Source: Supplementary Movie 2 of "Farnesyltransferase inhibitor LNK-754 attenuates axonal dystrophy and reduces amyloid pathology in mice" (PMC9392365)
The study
The authors test two drugs that block the enzyme farnesyltransferase, LNK-754 and lonafarnib, in mice that develop amyloid plaques. They also use cultured neurons to ask what the drugs do to endosomes and lysosomes.

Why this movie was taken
It is the LNK-754 example in a set of three; the others show vehicle (DMSO) and lonafarnib. Wild-type primary mouse forebrain neurons (from E15.5 embryos) were grown for 7 days, treated with 10 nM LNK-754 for 48 hours, then moved to medium from untreated cultures with 25 nM LysoTracker-Green for 30 minutes and filmed live. LysoTracker-Green labels acidified late endosomes and lysosomes. The display appears inverted: in the paper's matching still images the label is shown as black puncta. Single panel, 27 frames (about 23 distinct). The methods mention 1-s exposures every minute, but the frame interval of this file is not confirmed; no clock or scale bar is visible in the frames seen.

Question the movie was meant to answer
How do LysoTracker-labelled vesicles behave over time in LNK-754-treated neurons: which move, which stay, how far and how fast?

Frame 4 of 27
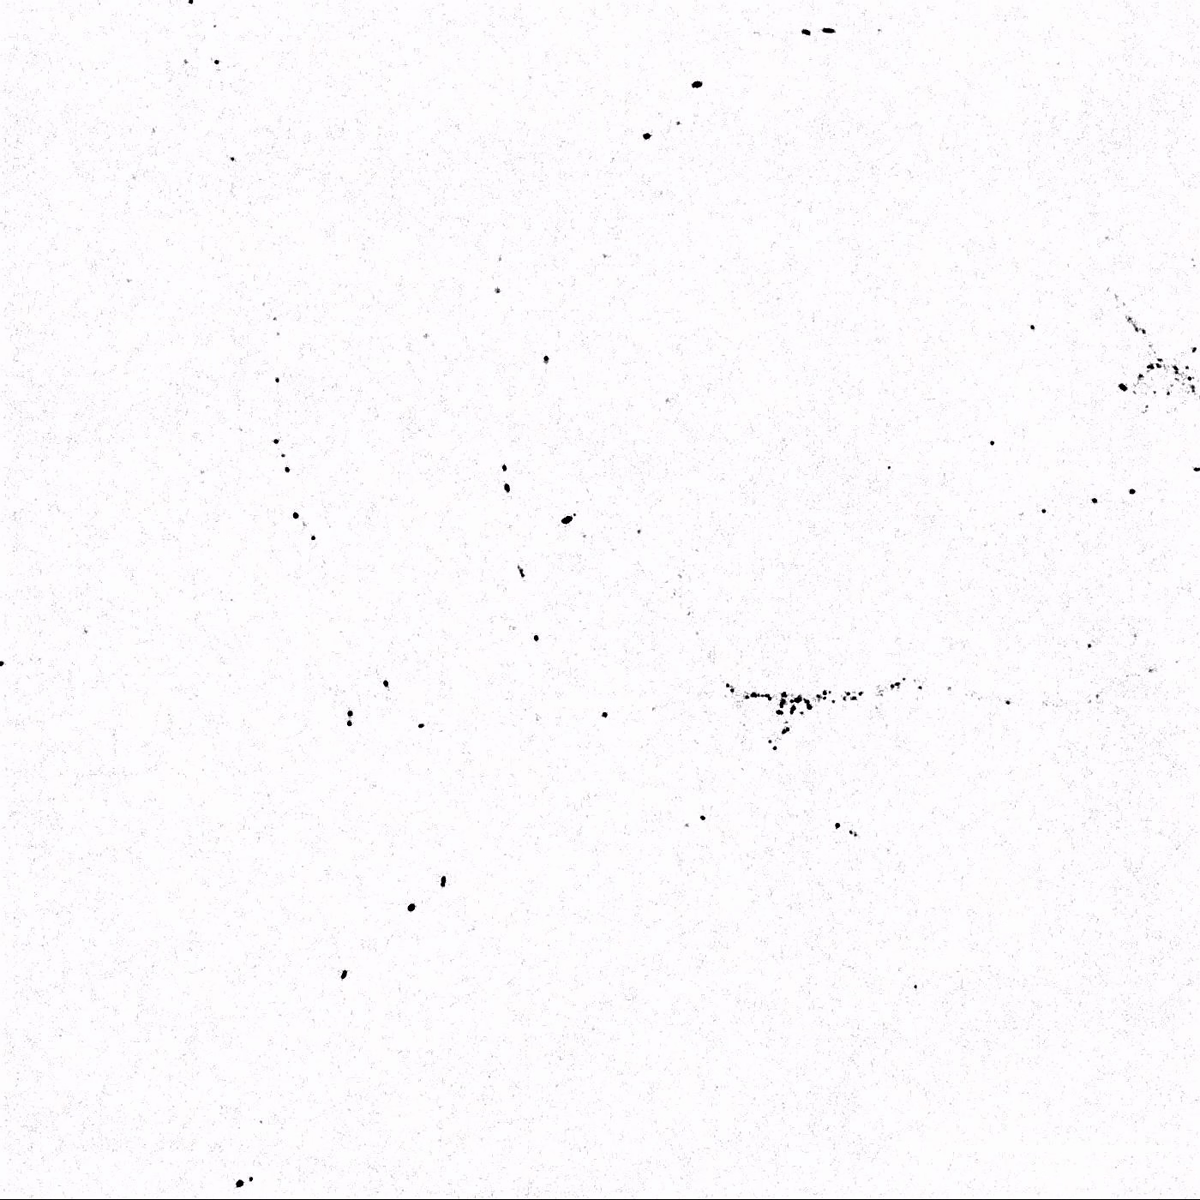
These neurons keep acidic late endosomes and lysosomes both around the cell body and out along their neurites. The vesicles' V-ATPase pumps in protons, and the low pH traps LysoTracker, so each punctum reports an acidified compartment; the membranes and microtubules that carry it are unlabelled. In axons generally, degradative vesicles form far from the soma and dynein hauls them home toward microtubule minus ends, while kinesins drive outward runs; others pause or stay docked. Farnesyltransferase attaches a lipid anchor to proteins such as Rheb, which helps lysosomes control mTORC1, so blocking it could plausibly alter lysosome behaviour. The movie asks how vesicles travel after 48 hours of LNK-754.

At this point the vesicles are concentrated in two places, a dense cluster with tapering arms near the centre and another at the right edge, probably two cell bodies with their proximal processes. Elsewhere, well-separated vesicles line up in files, as in the strings left of the central cell, which suggests they sit in thin neurites, probably axons. Some are elongated along the file, which could mean movement during the exposure, a tubular shape or two touching vesicles. A single frame cannot show which are moving, and only the vehicle movie can show what the drug changes.

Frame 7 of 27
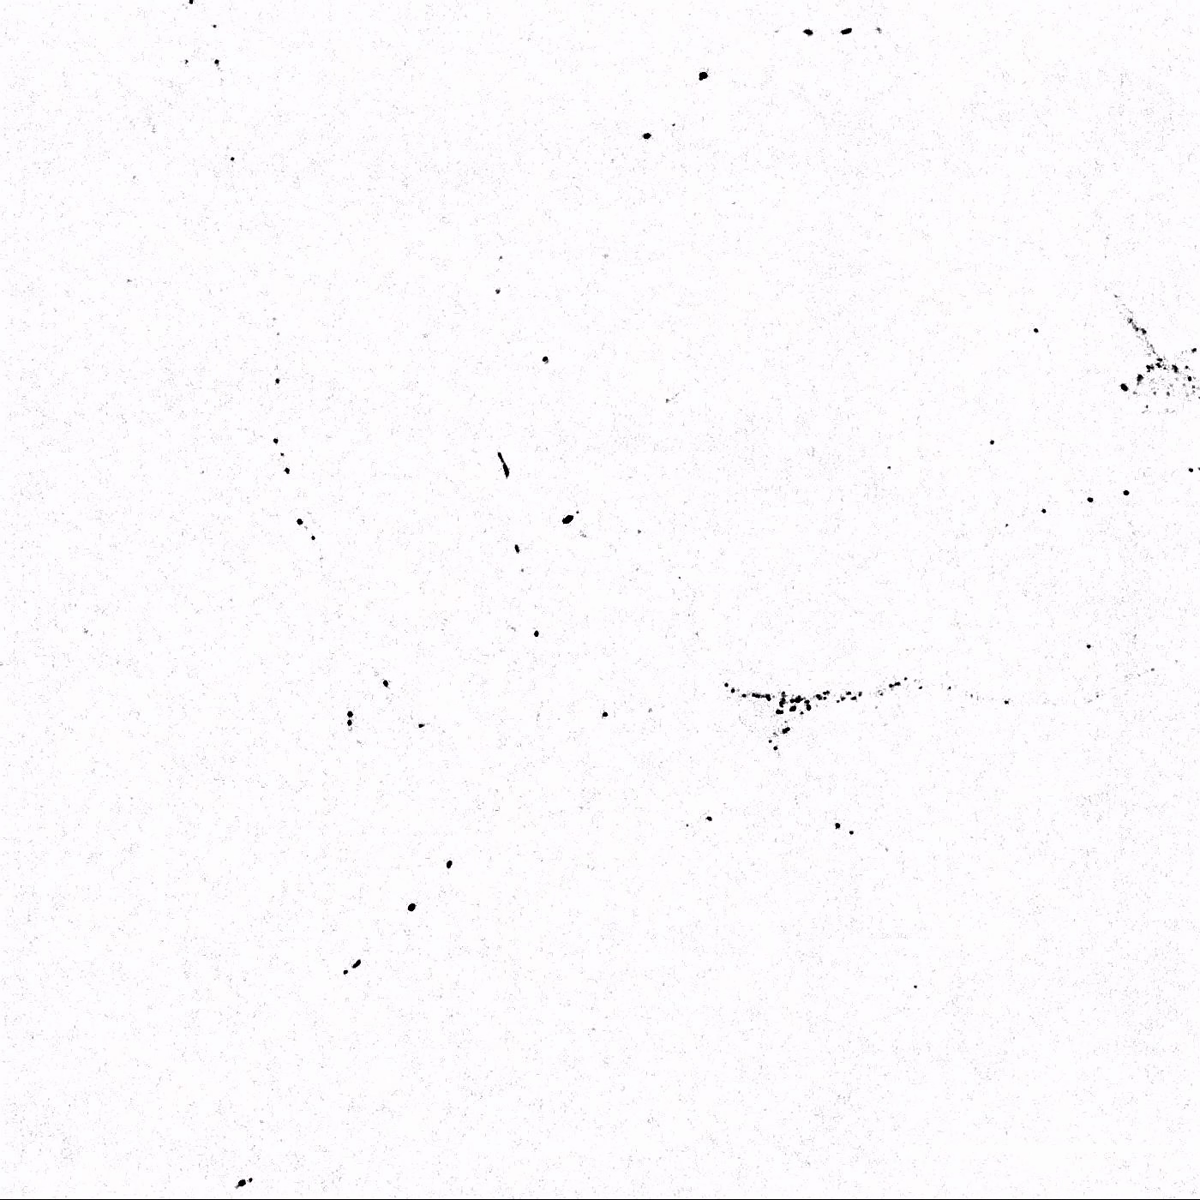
The neurons are moving some of their acidic vesicles along neurites while leaving close neighbours in place, so vesicles are probably engaging motors individually. In the file left of the central cell, one vesicle runs past a faint punctum that stays put, then slows. In the lower file, one vesicle shifts away from a large one that does not move, and another stretches and then separates from a small punctum, either by splitting or by pulling away from a vesicle it overlapped. At the top, one of two large neighbours runs off while the other stays parked. At the head of the left-central file, the rear of a close pair catches up with the front one and the two become one continuous streak; overlap, tubulation, fusion or movement during exposure could all explain it.

In the file below the right-hand cell, three vesicles make short steps the same way while a fourth stays put, which argues against whole-field drift. Both somatic clusters keep their layout. Because the axons cannot be traced to their cell bodies, these directions do not distinguish dynein from kinesin.

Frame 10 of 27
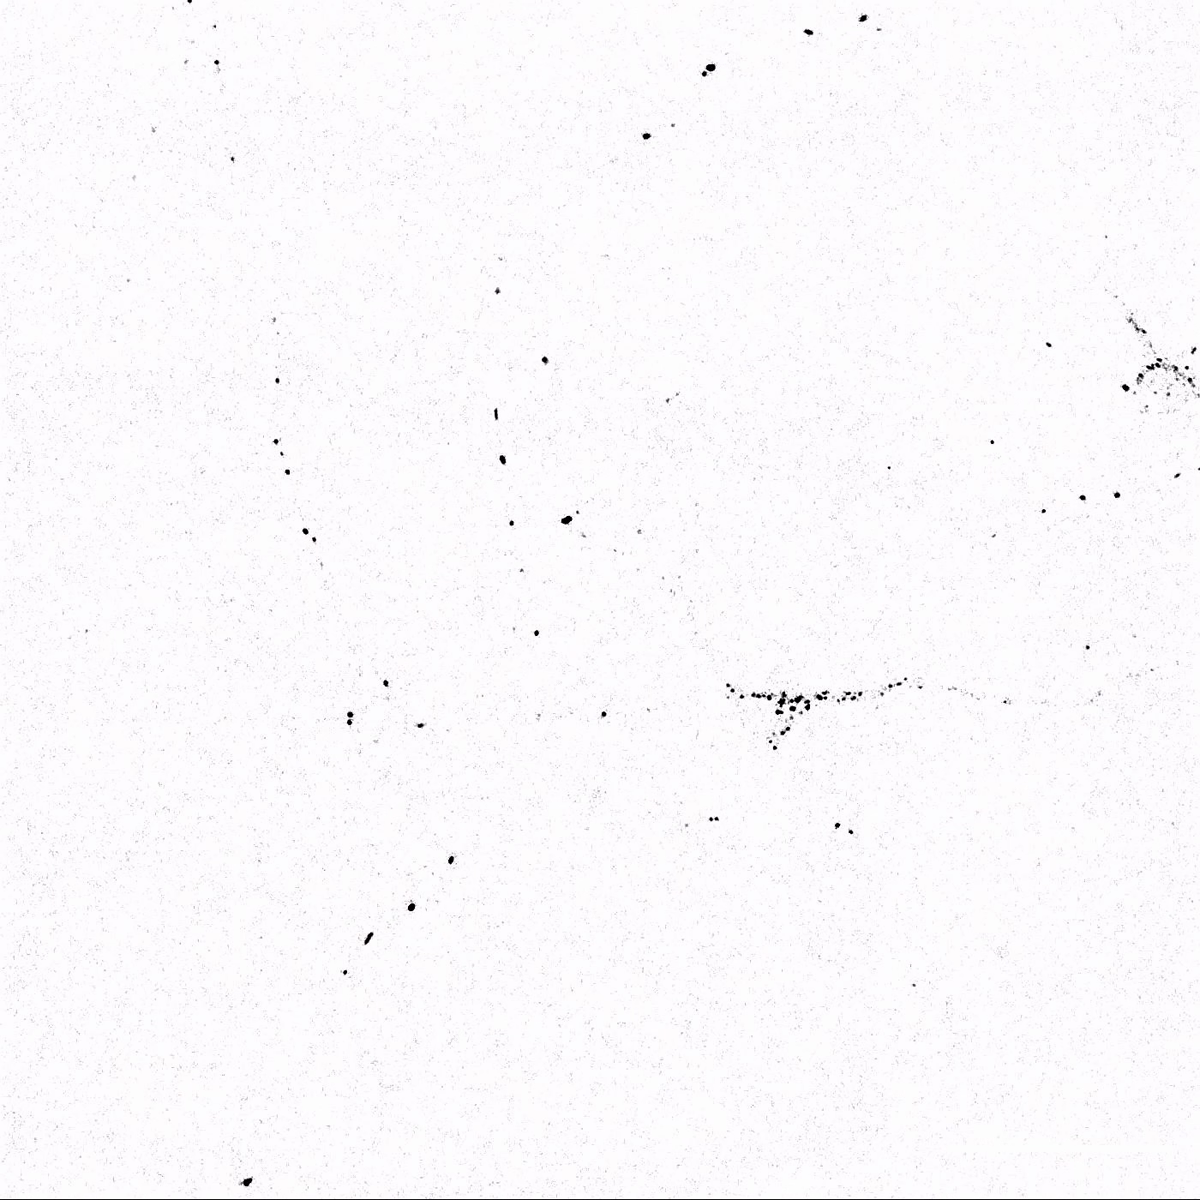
The neurons are sending several vesicles along the same neurite in one direction, while others there stay parked. In the file left of the central cell, the streak resolves into two compartments. A slender one pulls ahead fast, a compact one creeps only a little farther, and a third well behind them runs the same way, leaving the faint punctum it passed earlier in place. The separation makes lasting fusion unlikely, leaving two overlapping vesicles, or a tubule that split, as the likelier readings. A shared direction suggests that the same motor type dominates on all three, though without a traced soma it could be dynein or kinesin.

Lower down, an elongated vesicle leaves a small punctum behind and advances toward a large vesicle that stays put. At the top, the vesicle that left its parked neighbour keeps running. Below the central cell, one punctum resolves into two. In the far-left file, one vesicle creeps toward a stationary neighbour. Below the right-hand cell, the three earlier movers continue the same way, so their transport is sustained rather than jitter. Both somatic clusters barely rearrange.

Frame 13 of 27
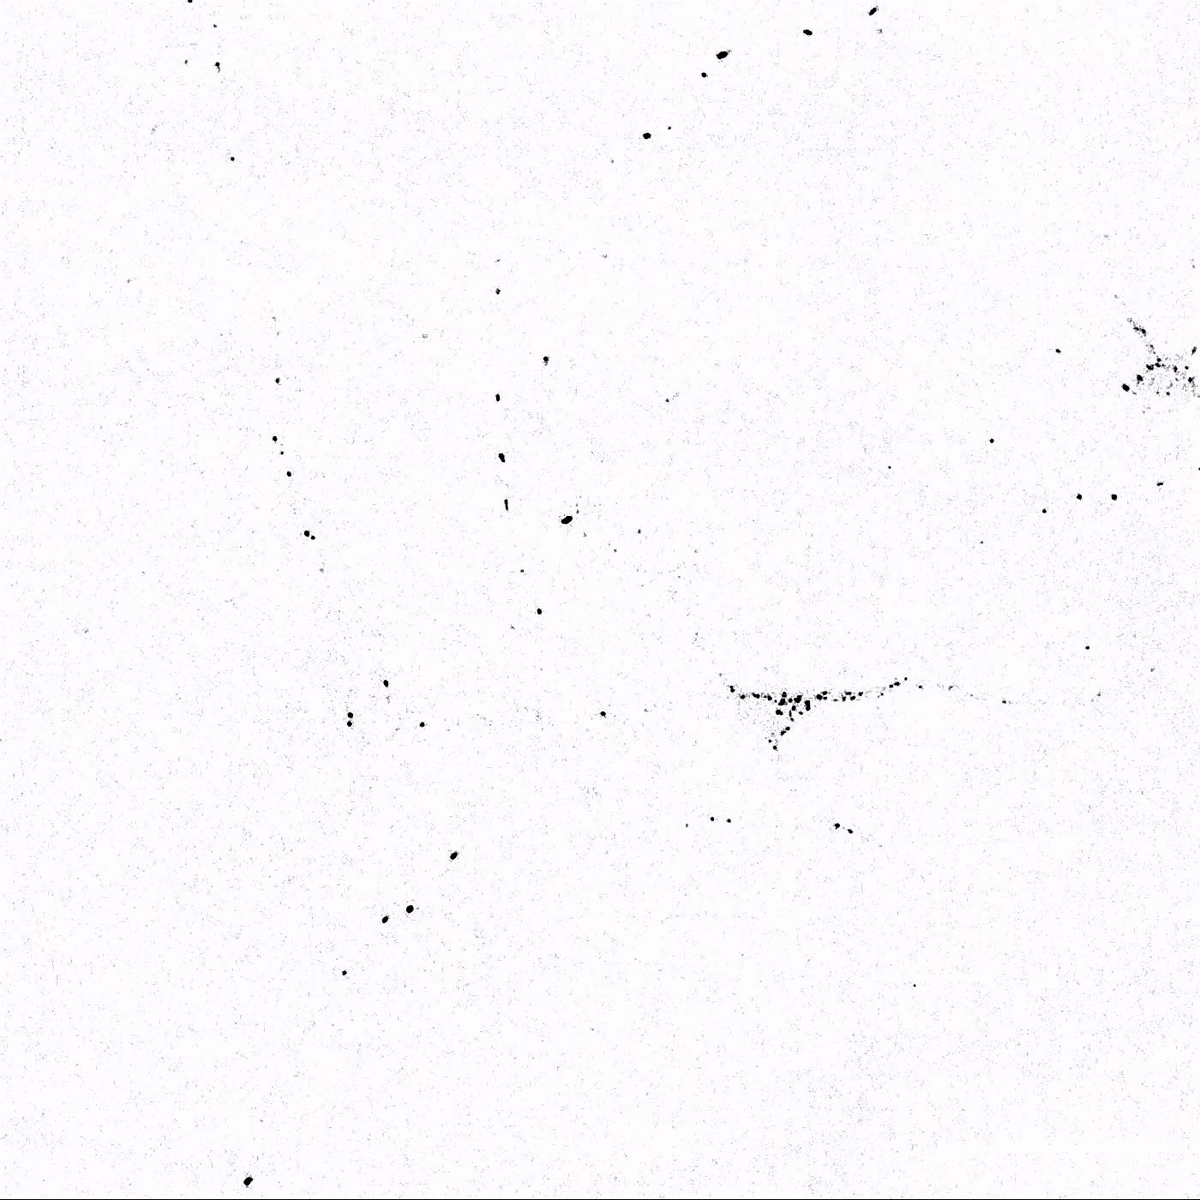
The neurons are transporting vesicles in runs and pauses, and individual vesicles switch between them. In the file left of the central cell, the slender leader advances more slowly while the compact follower has paused. Behind them, two vesicles that barely move at first run the same way, the nearer one toward the paused follower, so motor engagement is probably regulated vesicle by vesicle.

Shape tracks motion: in the lower file, the elongated vesicle runs toward the large stationary one, then rounds up and stops just short. No fusion is seen. Elongation therefore more likely reflects movement during the exposure, or stretching by motors, than a permanently tubular shape.

Below the central cell, one of two adjacent puncta moves steadily away while its partner stays. At the top, a large vesicle leaves a small companion behind, and a much fainter punctum lies ahead of it along the same line. The three movers below the right-hand cell continue, the rearmost fastest. Both somatic clusters remain largely in place.

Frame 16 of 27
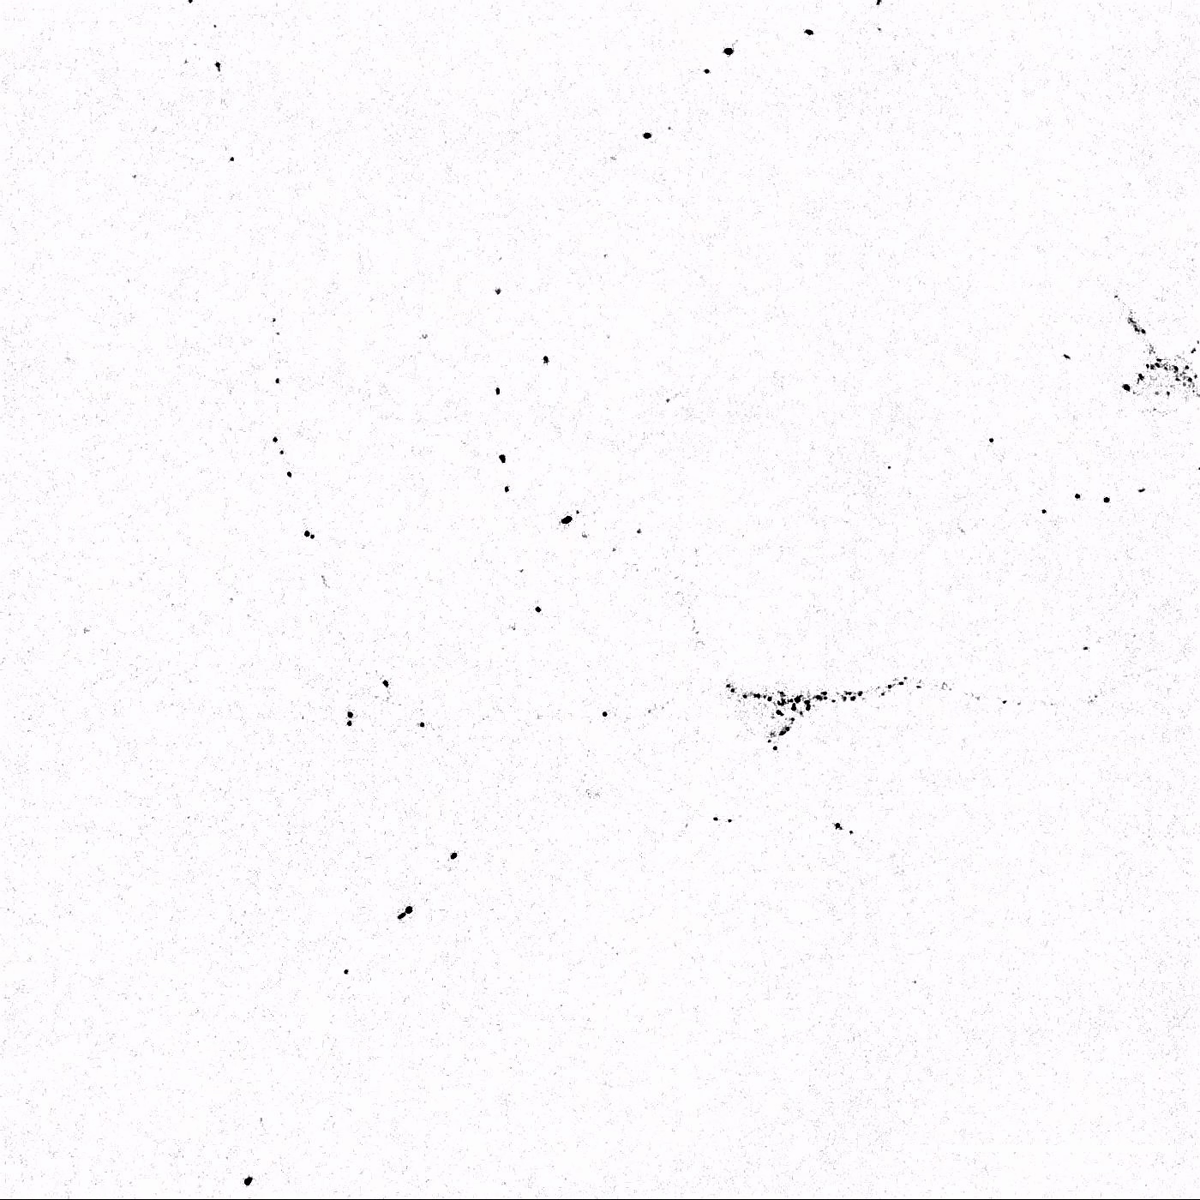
In these neurons, moving vesicles are starting to catch up with slower or parked ones. In the lower file, the vesicle that stopped just short of its large neighbour was only pausing. It resumes and now abuts the large one, with two lobes still visible, so they may be touching, tethered or overlapping in projection. In the far-left file, the creeping vesicle likewise reaches its stationary neighbour, and the two share one outline. Late endosomes and lysosomes exchange contents when they meet, but LysoTracker reports only acidity and cannot show mixing.

In the file left of the central cell, an elongated vesicle closes on a paused one, slows and becomes compact, again linking shape to motion. Below the right-hand cell, the lead mover has almost halted while the rearmost keeps its pace, so spacing shrinks. That could reflect a local obstacle or independent loss of motor engagement. At the top, the runner reaches the edge of the field and is leaving it.

Meanwhile a vesicle beside the right-hand cell travels toward it, opposite to that file. If it lies in that cell's axon, dynein would be the likely motor, but the neurite is unlabelled.

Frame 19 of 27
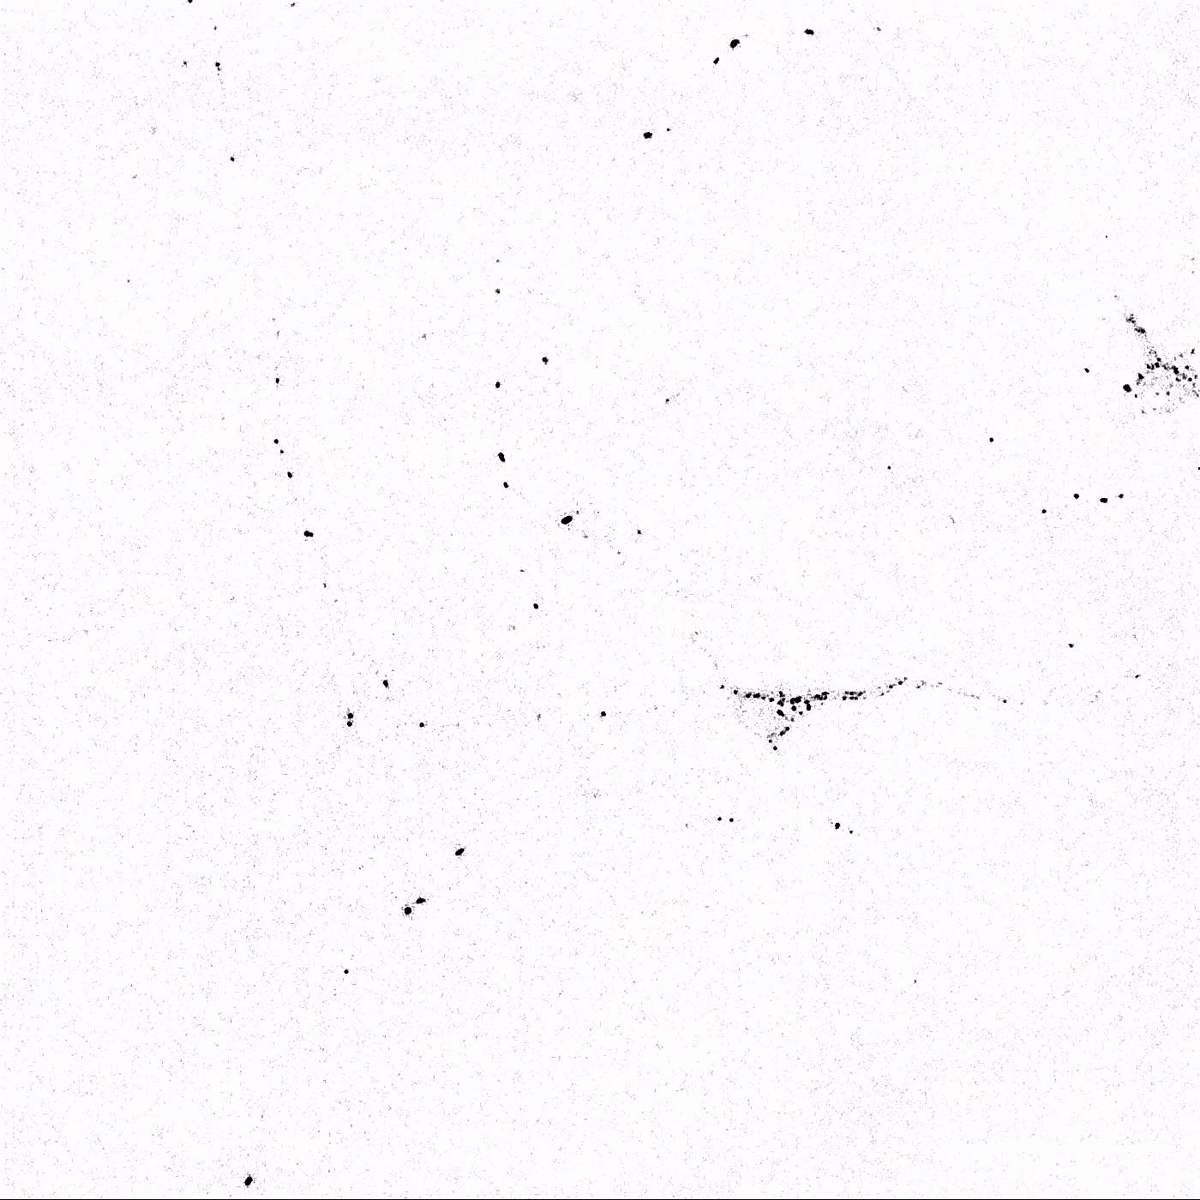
The neurons can move an acidic vesicle past a parked one without stopping it. In the lower file, the small vesicle that abutted its large neighbour merges into its outline, emerges as a tail on the far side, then separates there while the large one stays put. Passing along a neighbouring microtubule track is the simplest reading, since axons hold parallel microtubules (PMC7873188), and it argues against lasting tethering or complete fusion. Brief content exchange, or fusion followed by fission, cannot be excluded because the two overlap midway. Ahead, another vesicle also creeps the same way and elongates.

At the top, the small companion left behind earlier now runs after the large vesicle and narrows the gap, so it had only paused. Below the right-hand cell, the rearmost mover closes on one that has nearly stopped. The vesicle beside that cell speeds up and then eases on its approach, consistent with dynein transport in bursts if this is its axon. Between the two cells, a vesicle parked since the first frames starts to run. Vesicles left of the central cell only creep, and in the far-left file the touching pair stays as one outline.

